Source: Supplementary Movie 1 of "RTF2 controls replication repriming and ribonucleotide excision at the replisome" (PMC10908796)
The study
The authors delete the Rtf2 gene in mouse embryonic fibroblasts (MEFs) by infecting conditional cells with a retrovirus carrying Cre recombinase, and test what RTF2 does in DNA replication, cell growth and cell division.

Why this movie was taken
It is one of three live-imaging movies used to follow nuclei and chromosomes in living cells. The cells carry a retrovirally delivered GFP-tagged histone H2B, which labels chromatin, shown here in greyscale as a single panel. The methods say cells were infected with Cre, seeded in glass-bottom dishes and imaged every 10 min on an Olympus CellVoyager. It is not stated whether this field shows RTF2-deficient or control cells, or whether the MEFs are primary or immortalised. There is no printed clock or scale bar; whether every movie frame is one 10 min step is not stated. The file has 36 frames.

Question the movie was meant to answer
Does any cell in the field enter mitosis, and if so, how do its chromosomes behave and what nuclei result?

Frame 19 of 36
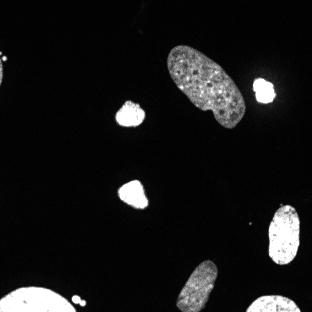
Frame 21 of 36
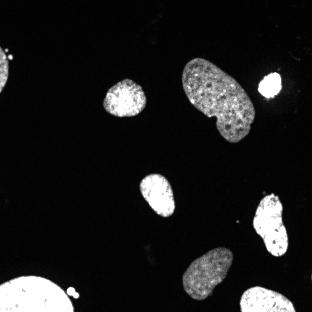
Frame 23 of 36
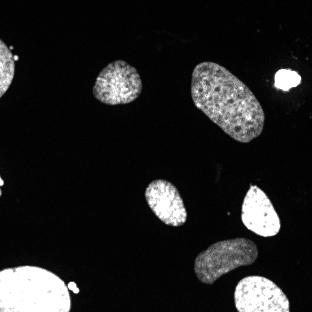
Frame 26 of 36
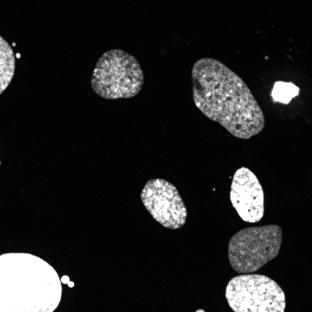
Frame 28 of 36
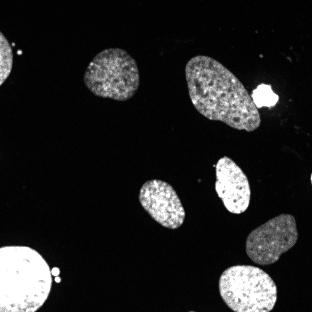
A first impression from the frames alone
The compact mass stops wandering, turns knobbly and then stays on the upper nucleus, suggesting capture of a dying cell. Seen: until about frame 18 the mass is smooth and shifts its position strongly between frames. From frame 19 it is knobbly and moves in smaller steps, then drifts to the upper nucleus and stays over the same end from frame 31 to 35. Established: fibroblasts can engulf apoptotic cells. Inference: a loosely attached dying cell may have been tethered and perhaps engulfed, so that a bulky phagosome presses on the host nucleus. A dead cell simply lying on top, or a cell that died after long mitotic arrest, remains possible.

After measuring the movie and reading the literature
Dead-looking cell stops drifting beside a fibroblast nucleus
One compact, dead-looking cell that jumped around between frames turned knobbly, slowed about threefold, and ended resting against a neighbouring nucleus that narrowed, which fits a corpse that got stuck but does not show that the neighbour held or swallowed it.

What cannot be tested comes first: nothing in this movie marks cell death, membranes or depth, and there is one event only (1 mass, 1 neighbouring nucleus, 1 of 3 movies; an all-frame search of the other two found no such body).

In a field of RTF2-deficient, SV40-immortalised mouse fibroblasts, a very bright compact chromatin body with a faint cell-sized halo lies near a large interphase nucleus while another cell divides. It looks dead, but that is an inference.

The observation stands. To frame 18 the body jumps about 21 pixels per frame, often reversing. From 19 the median is about 7, and at 31-35 about 2.5. The best change-point falls at frame 19 and survives tests that search every split and allow for autocorrelation, though the strictest gives only p=0.034. Neighbours keep small steps, so the stage is not the cause. The outline roughens at 19-20, relaxes into its earlier range at 21-24, and roughens again from 25. Faint specks appear beside the body from frame 20 while distant background stays flat.

Contact with the upper nucleus runs from frame 27 to 35. The nucleus and body approached each other in turn. At frames 30-31 the nucleus plus body lost 18.7% of its area in one frame; no smooth-outlined nucleus in this movie lost more than 6.1% (103 steps), and the only larger loss in the other movies was a cell entering mitosis. Overlap alone cannot explain it, since the loss exceeds the body's area.

The plainest reading is that a loose corpse became attached and came to lie against a migrating fibroblast. Several measurements weaken capture by that fibroblast. After slowing, the two drew apart again, from 7-13 to 24-26 pixels, before touching. Movement with the nucleus as one rigid unit was not shown. The nucleus was already notched on its far side before contact. Attachment to the dish is therefore nearly as likely as attachment to the cell.

Uptake remains possible. Progressive host-nucleus deformation accompanies uptake of dead cells by human fibroblasts (PMC7864402; PMC6695441), but a crescent nucleus is their criterion and none is seen here.

The source paper does not discuss the event; its Supplementary Fig. 2j crops the same movie to the dividing cell. Fibroblast handling of corpses is established, so this single scene adds a track but no new principle. A membrane label and z-stack would decide between attachment, uptake and chance overlap.

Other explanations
1. Uptake by the upper fibroblast (0.25). For: nucleus narrows with contact, an 18.7% one-frame fall against at most about 6% in the non-mitotic control steps; progressive deformation of the host nucleus is described during uptake (PMC7864402). Against: no full crescent; narrowing runs along the whole nucleus; it was already deeply notched away from the mass in frames 15-22 and had a dark dent in 25-30; no depth.
2. Corpse settled on dish or debris and the migrating cell met it (0.30, included in the attachment total). For: slowing precedes nuclear contact by 8 frames; gap widened again in 22-25; specks nearly static late. Against: mass still moves up to 16.5 px in frames 19-28; host cytoplasm is unlabelled, so earlier contact is possible.
3. Living cell in long mitotic arrest, or another rounded state (about 0.08). For: RTF2 loss gives abnormal mitoses. Against: jumps of 20-40 px, smooth blob, no exit in 35 frames.
4. Artefact (about 0.02): stage drift, gain or focus. Against: neighbours step a few px, far specks do not rise. Saturation hides interior structure only.

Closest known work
Nearest, opened in passages: PMC7864402. Human fibroblasts and other normal lines take up added homotypic necrotic cells; stages run from contact without nuclear deformation to progressive deformation and a marked crescent. Same: dead-looking body against a fibroblast nucleus that deforms. Different: labelled dead cells, tubulin, staged images; here chromatin only, no crescent, mouse cells and a spontaneous event. PMC6695441 (opened in passages): all 21 normal lines engulf dead cells, crescent host nucleus as criterion; same differences. PMC4669813 (opened in passages): Mer tethers apoptotic cells to macrophages before uptake; different cell type, no tracking. PMC5712531 (not opened, opening): fibroblasts known for half a century to engulf apoptotic cells. Left as new: only a track of one body slowing as its outline changes, which is no new principle.

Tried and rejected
Simple shuffle p-value replaced by block and AR(1) tests, which weaken it. Landmark tracking on a bright rim spot became unreliable about frame 29-31. Rigid texture registration failed at 30-32. Masked host area overstates the loss, so union area was used. Speck matching is weak before frame 30 (r 0.14-0.32). Edge sharpness of the mass falls from about 70 to 60-65 after 18 and about 50 late: dimming and crenellation cannot be separated under saturation. Stage drift and gain change rejected. No compact body in other movies to compare.

